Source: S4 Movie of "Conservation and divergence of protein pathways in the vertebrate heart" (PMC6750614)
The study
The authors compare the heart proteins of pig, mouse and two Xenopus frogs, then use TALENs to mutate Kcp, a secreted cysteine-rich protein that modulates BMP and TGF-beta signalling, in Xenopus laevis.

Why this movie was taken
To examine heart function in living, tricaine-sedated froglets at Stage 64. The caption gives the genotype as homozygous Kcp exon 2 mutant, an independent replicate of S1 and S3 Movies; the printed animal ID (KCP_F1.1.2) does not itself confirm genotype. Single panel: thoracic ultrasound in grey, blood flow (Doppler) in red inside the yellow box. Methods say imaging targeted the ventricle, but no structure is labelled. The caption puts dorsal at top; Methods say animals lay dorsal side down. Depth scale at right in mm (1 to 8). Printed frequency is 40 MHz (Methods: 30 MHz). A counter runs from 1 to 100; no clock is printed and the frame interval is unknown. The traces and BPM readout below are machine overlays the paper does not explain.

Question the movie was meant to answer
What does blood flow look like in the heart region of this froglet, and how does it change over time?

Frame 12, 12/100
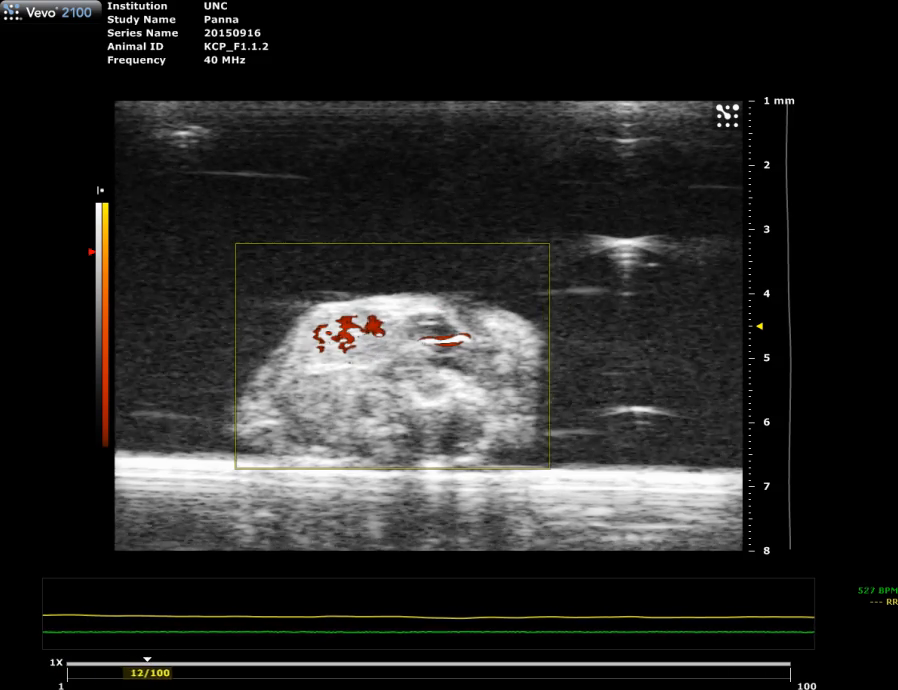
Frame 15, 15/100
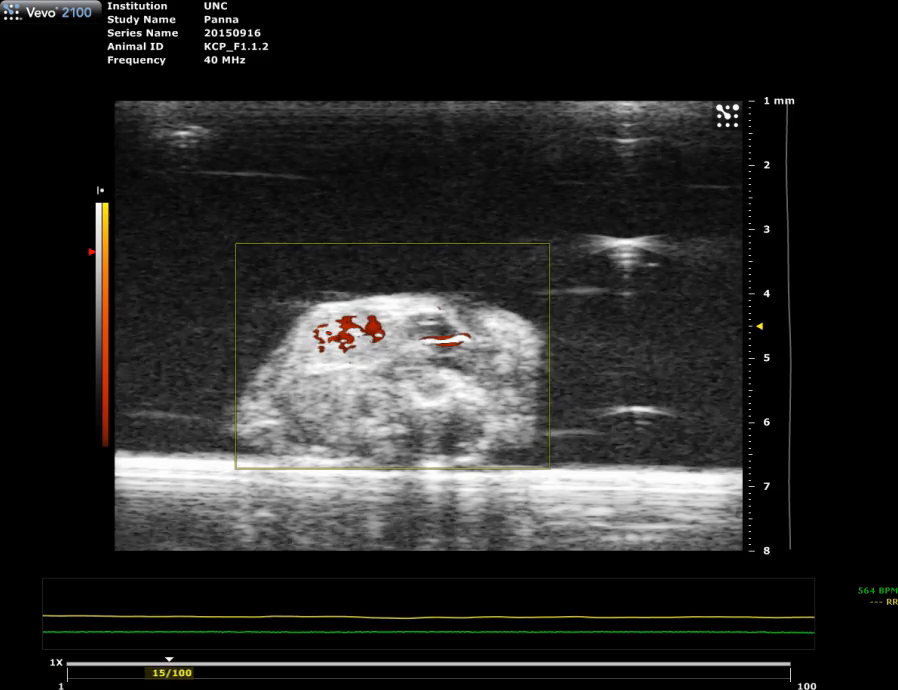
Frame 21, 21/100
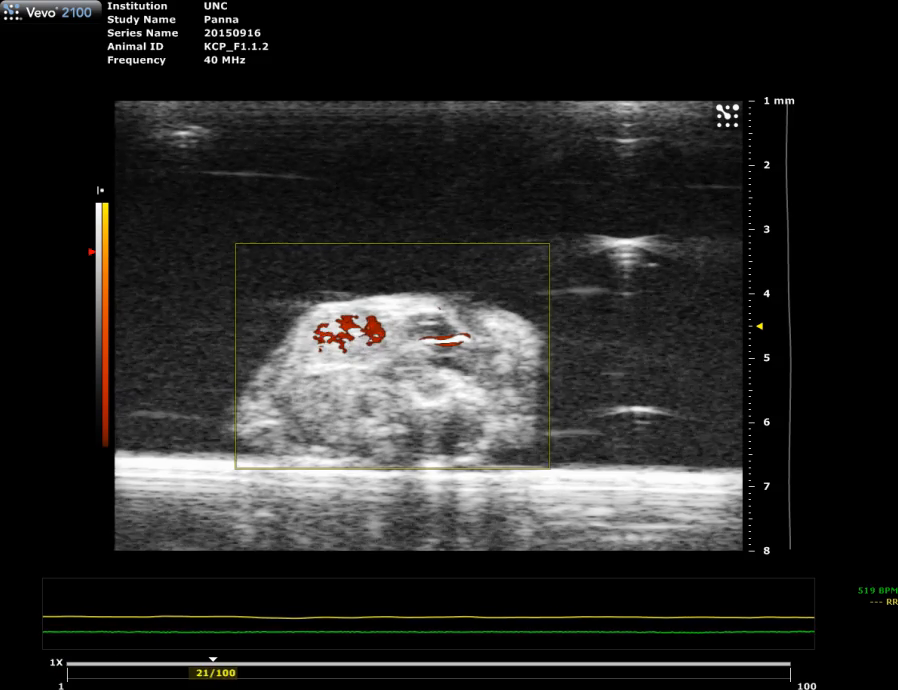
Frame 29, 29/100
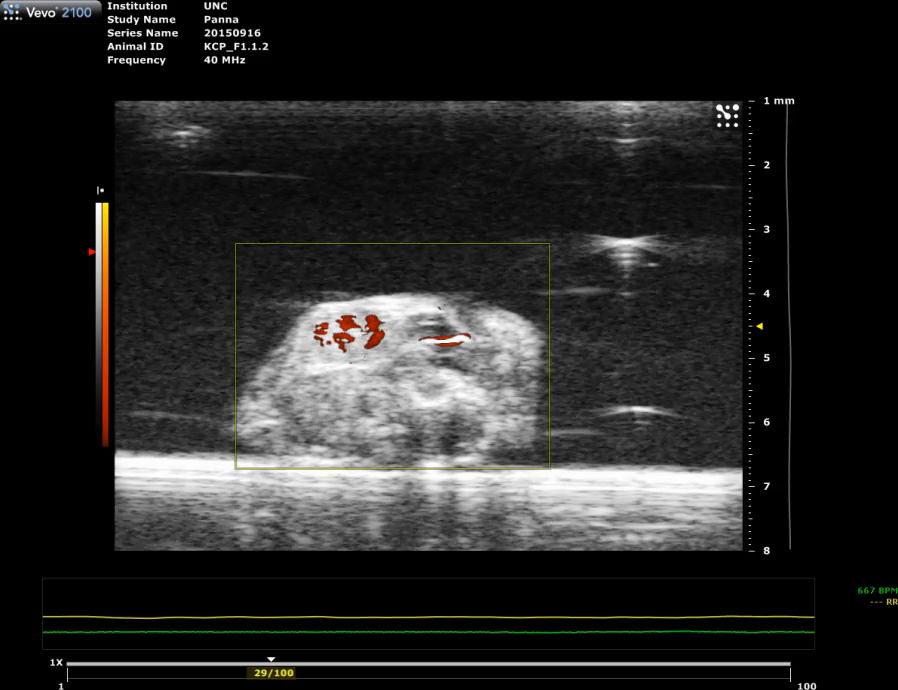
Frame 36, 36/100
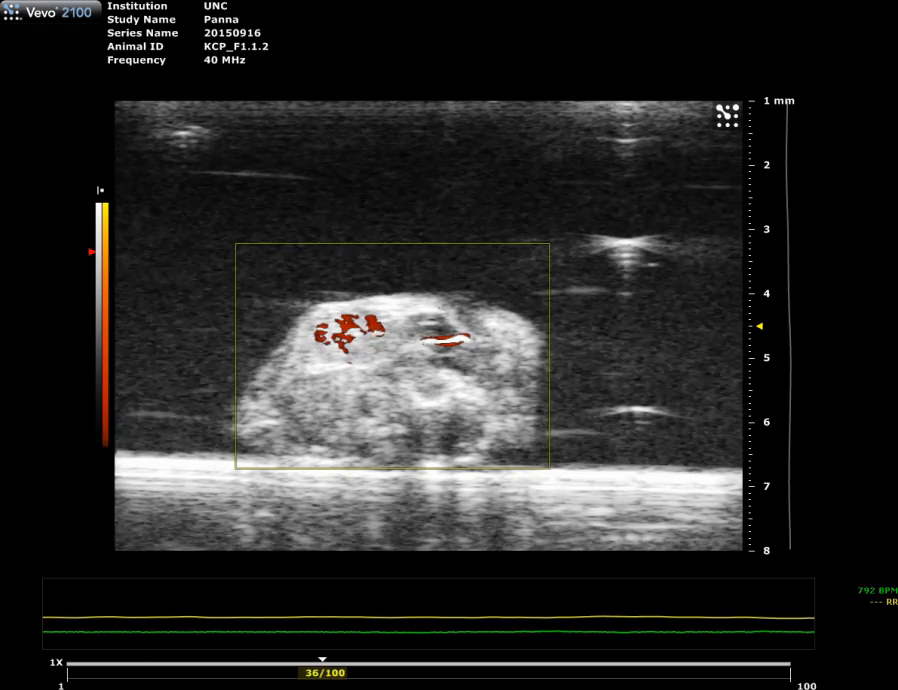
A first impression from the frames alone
A local tissue movement recurs every 27–31 counts, and its first three episodes coincide with loss of deep flow. Seen frame by frame (my notes): the tissue under the cluster briefly changes echo texture at about 6–10, 31–37, 61–65 and 89–92, while skin and deeper body mostly stay still. Deep near flow is lost around the first three episodes (gone by 5–6 and 36, and at its deepest end by 62). Around the fourth it is nearly absent, then flashes on at 90–91. The tissue movement is more regular than the flow, which also falters at 77–88 with no partner movement. Inference: this could be the best trace of a beating wall in the clip, with contraction emptying small deep spaces. Breathing, or tissue carried through the plane, is an equally open reading. Four episodes are too few to prove a rhythm.

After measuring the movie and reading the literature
Slow regular heartbeat-like flicker beside weak blood flow
In one ultrasound clip of a froglet captioned as a Kcp mutant, a small area of tissue touching the blood-flow patch flickers four times at an even spacing of about 28 frames, probably the heartbeat, but the blood flow itself does not clearly follow that rhythm.

The frog heart is a spongy single ventricle, so in a thin ultrasound slice its beat may show as flickering echo texture rather than a moving wall. That is probably what the first reader saw, though the recording has no valid ECG or frame times to prove it.

The tissue episodes are real but small. With Doppler pixels removed, echo texture around the flow cluster changes at frames 6-10, 31-38, 61-65 and 88-92, close to the reader's times. The best trace is a block at the cluster's right edge, in an area that never carries red. It flickers in 4 of 4 episodes, 27-28 frames apart, and its autocorrelation at lag 28 (0.63) was reached by none of 5,000 noise surrogates. Over the whole section, however, only 2 of 35 blocks near the cluster show all four episodes, against 0 of 111 elsewhere. Some of the signal is a dim Doppler speck; without it the fourth episode is marginal. No displacement above 0.1 pixel was found, so "texture change" fits better than "movement".

The flow half is not established. Deep flow is low around the first three of four episodes, but shift tests give p from 0.04 to 0.125 depending on the version. Flow lacks a clear 28-frame rhythm, fades at 75-83 without a tissue event, and flashes on during the fourth. Contraction squeezing blood from deep spaces remains untested.

Heartbeat is the best reading, about 70%. The same masked measure finds a beat-length tissue cycle at the Doppler period in 2 of 3 other Doppler clips (S1, S3); S2 is unclear because its distant control behaves similarly. Display leakage is the main rival, about 15%, then breathing, about 10%, made less likely by still distant tissue.

S1, S2 and S3 cycle every 13-17 frames, S4 every 28, at nearly the same trace scroll per frame. If the time base is shared, this heart beat about half as fast. S1 and S3 are also captioned mutant, so slowness does not follow genotype; sedation depth, temperature or a failing animal could all do it.

The paper reports only reduced flow, and Fig 6D shows single stills. Slow beating in anaesthetised amphibians is known; the nearest opened paper is on axolotl. What is new is only this one clip's local rhythm. Separately, the burned-in names of S5 ("null") and S6 ("het") contradict their captions, a caution for genotype comparisons. A longer recording with ECG and frame times would settle the rhythm.

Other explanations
1. Overlay or video compression leaking into grey pixels, about 15% as the whole cause, and certainly part of it. For: the dim speck at (350,362), confinement to the cluster's edge, contrast falling with wider margins. Against: the right-edge area never carries red yet shows 4 of 4 episodes; large Doppler changes at 75-83 leave grey tissue unchanged; tissue change correlates only 0.20 with changed Doppler pixels outside events, 0.35 overall. Codec ripple has a 4-frame period.

2. Breathing or buccal movement, about 10%. For: slow, periodic. Against: 0.2% tricaine; blank respiration readout and near-flat trace; 0 of 111 distant blocks follow. The sensor may not have touched the animal, so its silence is weak evidence.

3. Tissue carried through the plane by a heart just outside it. A single plane cannot separate this from wall; it is inside the 70%.

4. Chance, or another rhythm such as gut or skeletal twitch, about 5% for the tissue rhythm. For the flow link, chance stays open.

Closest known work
Nearest opened paper: PMC9705478 (passages), axolotl micro-echocardiography. Same: slow beating of an anaesthetised amphibian with a trabeculated ventricle under ultrasound (27-48 beats/min anaesthetised, 21.7 resting). Differs: species, properly timed Doppler rate, no Kcp.

PMC6750614 (source, opened): same movies, reports reduced flow only.

PMC9770357 (passages): adult Xenopus laevis heart rate by audible Doppler, about 17 bpm at the 2 h check after 1 h immersion in 5-10 g/L tricaine. Same: a tricaine-exposed Xenopus heart can beat slowly. Differs: adults, higher dose, no images.

PMC5307353 (listed in a check, not opened): OCT of Xenopus tropicalis craniocardiac malformations.

One Kcp heart search returned only the source paper as relevant. Left as new: only the description of a local 28-frame echo rhythm in this one clip.

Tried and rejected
- Lag-4 correlation without masking: contaminated by Doppler pixels, redone masked.
- Deeper band y368-395: no significant recurrence, p=0.16.
- Block displacement: at most 0.08 px.
- Per-pixel spectral power: dominated by slow drift, no 28-frame peak.
- First recurrence null gave NaN from edge frames; fixed in checks.
- Hot region at x290-340, y375-435 changes slowly without the four episodes.
- BPM and RR readouts for absolute time: unreliable.
- Hidden 14-frame beat in S4: not found.
- S2 as a clean positive control: rejected, its distant control recurs almost as much.
- Whole-cluster spread of the rhythm: rejected, 2 of 35 near blocks.

